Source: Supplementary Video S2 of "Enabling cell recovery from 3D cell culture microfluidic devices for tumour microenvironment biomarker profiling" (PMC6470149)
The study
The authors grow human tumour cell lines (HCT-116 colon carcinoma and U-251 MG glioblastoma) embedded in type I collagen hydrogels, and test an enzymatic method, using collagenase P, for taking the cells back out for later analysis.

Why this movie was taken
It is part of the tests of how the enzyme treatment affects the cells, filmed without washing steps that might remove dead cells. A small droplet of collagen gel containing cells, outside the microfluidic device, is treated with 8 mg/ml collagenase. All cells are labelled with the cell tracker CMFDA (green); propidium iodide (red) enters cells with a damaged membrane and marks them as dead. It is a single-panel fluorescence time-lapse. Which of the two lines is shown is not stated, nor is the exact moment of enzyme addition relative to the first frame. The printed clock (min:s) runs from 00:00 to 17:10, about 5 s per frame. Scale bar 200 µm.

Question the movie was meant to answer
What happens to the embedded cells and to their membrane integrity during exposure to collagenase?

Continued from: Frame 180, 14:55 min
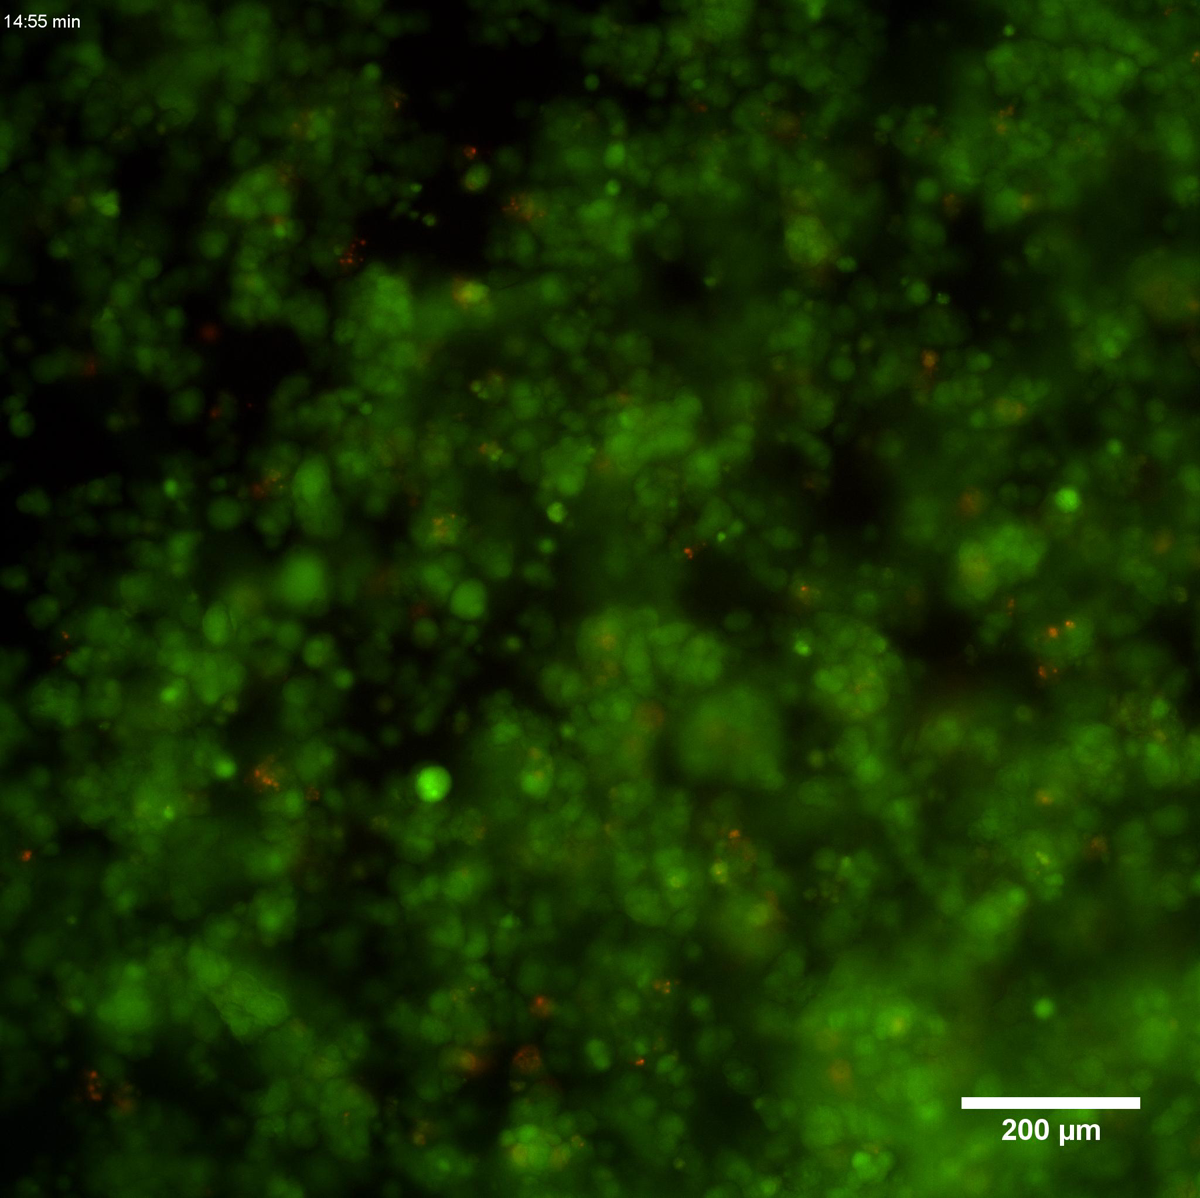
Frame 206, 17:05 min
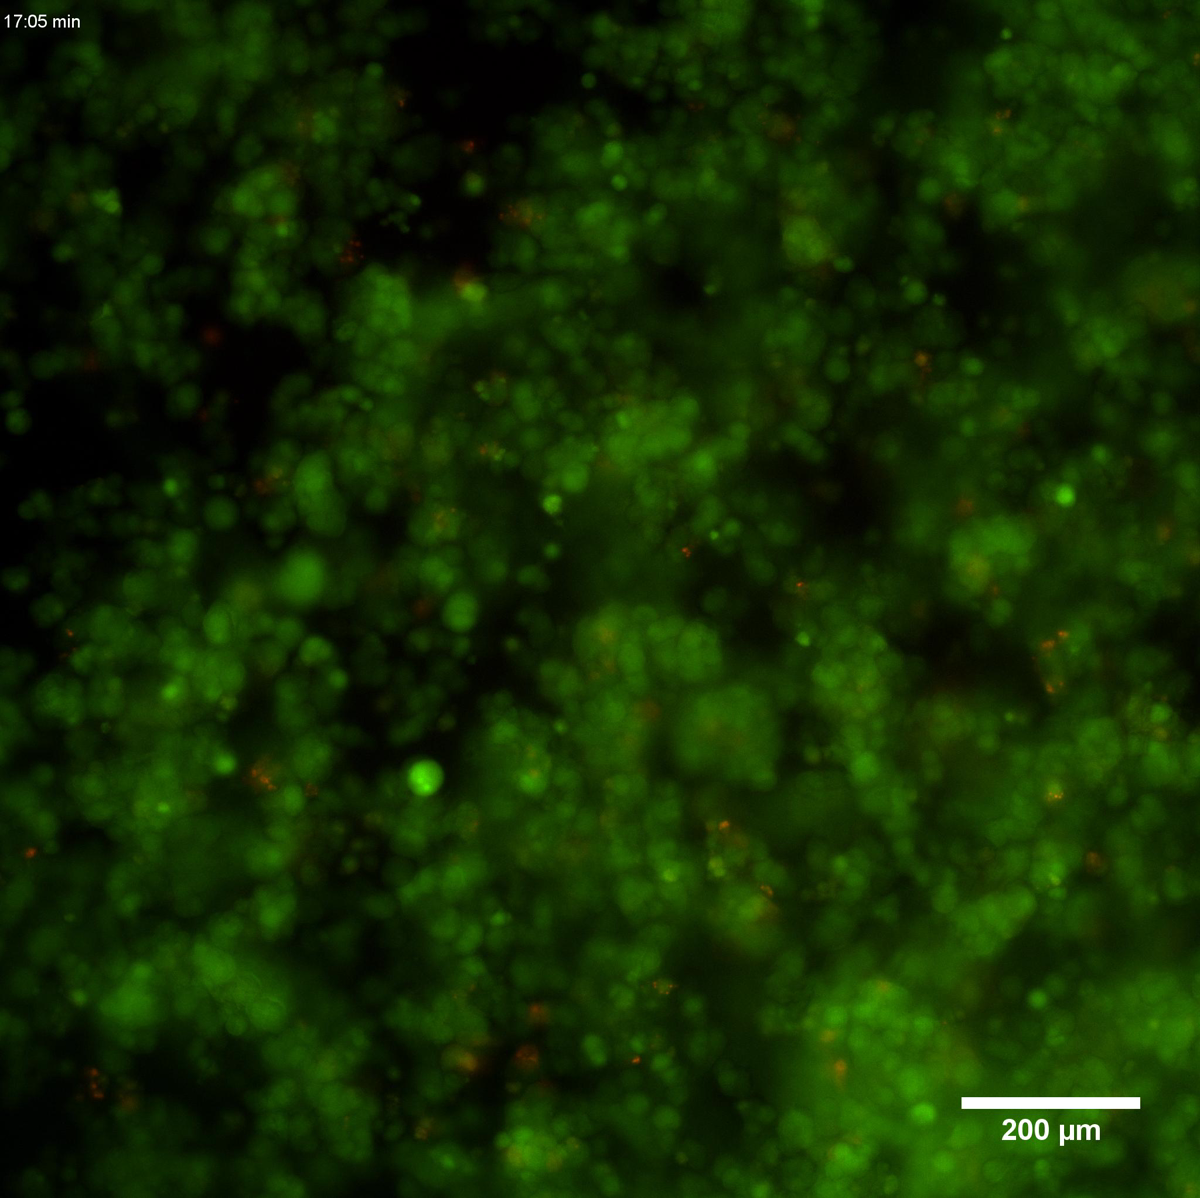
The cell layer is now close to rest. Cells in the centre and on the right creep together by only about 5 to 10 µm toward the upper left in two minutes, while those along the left border, which came loose first, hardly move. Such slow, shared drift suggests that crowded cells and remaining fibrils still link the layer as it slumps or is carried by a weak current. A mass roughly 100 µm wide near the centre moves as one; cell-sized lobes are now partly visible in it, so it is probably an aggregate lying slightly out of focus. Release to single cells looks incomplete here.

The lower-right patch continues to resolve into separate cells. The round CMFDA-labelled cell beside it remains visible, somewhat dimmer, and now shifts about 10 µm with the layer, so it too has probably lost its anchorage.

Specks emerging near the lower centre trace back to stained haze. The strongly CMFDA-labelled cell remains bright without evident propidium, and no traceable cell newly gains it. Enzyme exposure thus causes no visible wave of membrane failure here. However, dead cells already stained and at rest have themselves dimmed, so weak new uptake could be missed, and later death remains untested.

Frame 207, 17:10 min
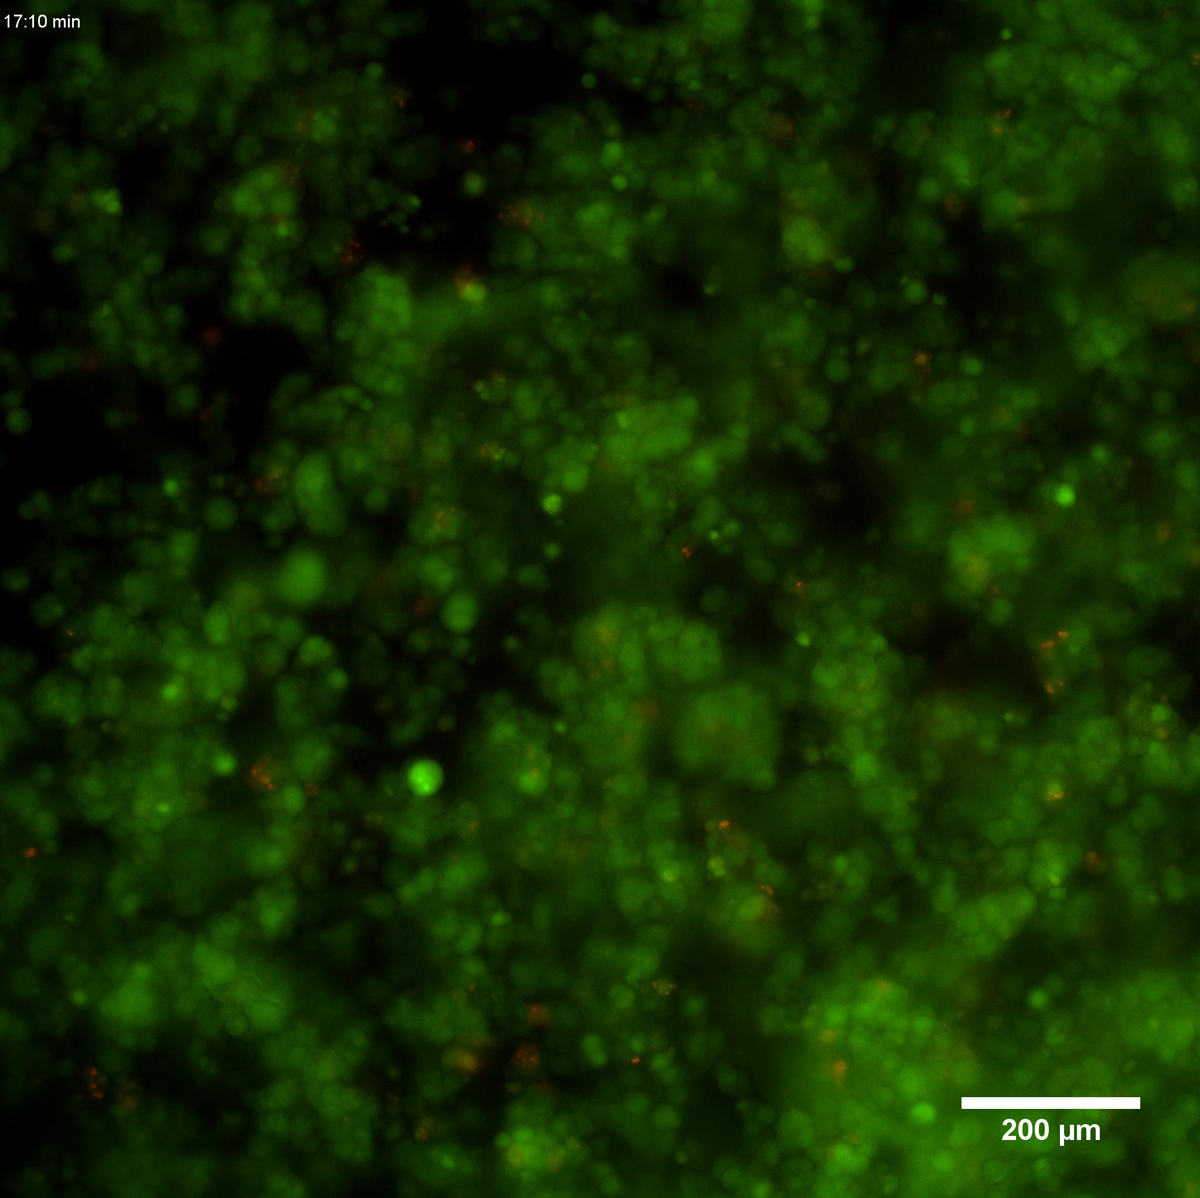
The cells do not visibly change in these last five seconds. The strongly CMFDA-labelled cell, its neighbours and the propidium-positive specks around it all hold their positions to within about a micrometre. Currents or remaining strain in the gel are therefore now too weak to carry cells as they did in the first minutes. This fits a layer that has mostly settled, although five seconds would also hide the slow creep of the preceding two minutes. The central mass is still in one piece, with its cell-sized lobes only partly resolved, so digestion has probably freed many cells from their fixed depths without fully separating every aggregate.

The strongly labelled cell remains round and bright with no evident propidium, and no other cell newly gains it. The movie ends with most visible cells retaining CMFDA and a propidium-positive minority, much of it traceable to earlier deaths. Over 17 minutes, loss of matrix support is thus not followed by widespread membrane failure; delayed death and the cells' ability to grow again are not tested here.

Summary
Type I collagen holds tumour cells at separate depths; collagenase P presumably cuts its fibrils until they can no longer resist gravity, strain and fluid currents. At 00:00 single cells and clusters hang through the gel, most CMFDA-labelled and a minority already propidium-positive. By 02:10 cells at the upper-left edge move passively, and by 04:30 some there separate from their neighbours. Support then fails as a front that crosses the field toward the lower right at roughly 100 µm per minute: the left side and the upper edge by 06:45, the strongly CMFDA-labelled cell at about 07:30–08:10 (moving about 80 µm by 08:55), the upper interior by 10:30, the centre-right by 12:45 and the lower right by 14:55. Cells typically move inward as the front arrives, then drift back. Behind it, haze resolves into crowded cells, probably settling into one layer, while sparse gaps open between groups. Abrupt changes across the whole field at 04:35 and 10:35 are probably pauses with refocusing. By 17:05–17:10 movement has nearly stopped, but clusters remain. The collagen is never seen here, so its digestion is inferred; in the paper's companion Video S1, a weaker 2 mg/ml solution removes most visible fibres within about five minutes.

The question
The embedded cells lose their fixed positions region by region, collect in a crowded layer and mostly keep CMFDA; no wave of propidium entry accompanies their release. The movie answers this partly. Release is clear from comparing 00:00, 08:55, 12:45 and 17:10. Membrane integrity is less certain. The propidium-positive cells that appear late mostly trace back to stained blurs, including the two that seemed newest, around 12:45 and 14:55, whose faint stained rings tighten as they come into focus. The strongly CMFDA-labelled cell dims mainly at the 10:35 refocus and then keeps its signal above the surrounding haze, so leakage is not needed. However, cells entering focus prevent a simple before-and-after death count, and propidium in cells already dead fades during the movie, so weak late uptake could be missed. Without an untreated control or a known enzyme addition time, baseline death cannot be separated from early enzyme effects, and delayed death is untested.

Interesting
1. Release travels as a front at a fairly steady speed. In other collagen gels, a lag before degradation has been attributed to enzyme diffusion (PMC7709630). Delivery from the droplet edge could set the pace here too, since fibres in Video S1 vanish within minutes, faster than this front crosses the field. However, diffusion alone should slow with distance, so erosion, flow or a gel that is thinner at its edge may contribute. I am fairly sure of the front, not its cause. Labelled collagen and enzyme, imaged confocally at several doses, would test this.

2. Clusters and a mass about 100 µm wide outlast matrix support. Cell–cell adhesion, perhaps cadherins, could hold them, as could residual collagen or simple crowding. I am moderately sure that they persist, and unsure why. Calcium chelation after digestion, with cadherin and collagen staining, would separate these.

3. In most regions cells move inward for about two minutes as the front arrives, then drift back toward the side that loosened first. Tensioned gel could recoil inward when its border is cut, after which freed material slumps outward; a circulating current is the alternative. I am confident of the reversal and unsure of its cause. Tracer beads in the gel and in the surrounding fluid, imaged in three dimensions, would tell these apart.

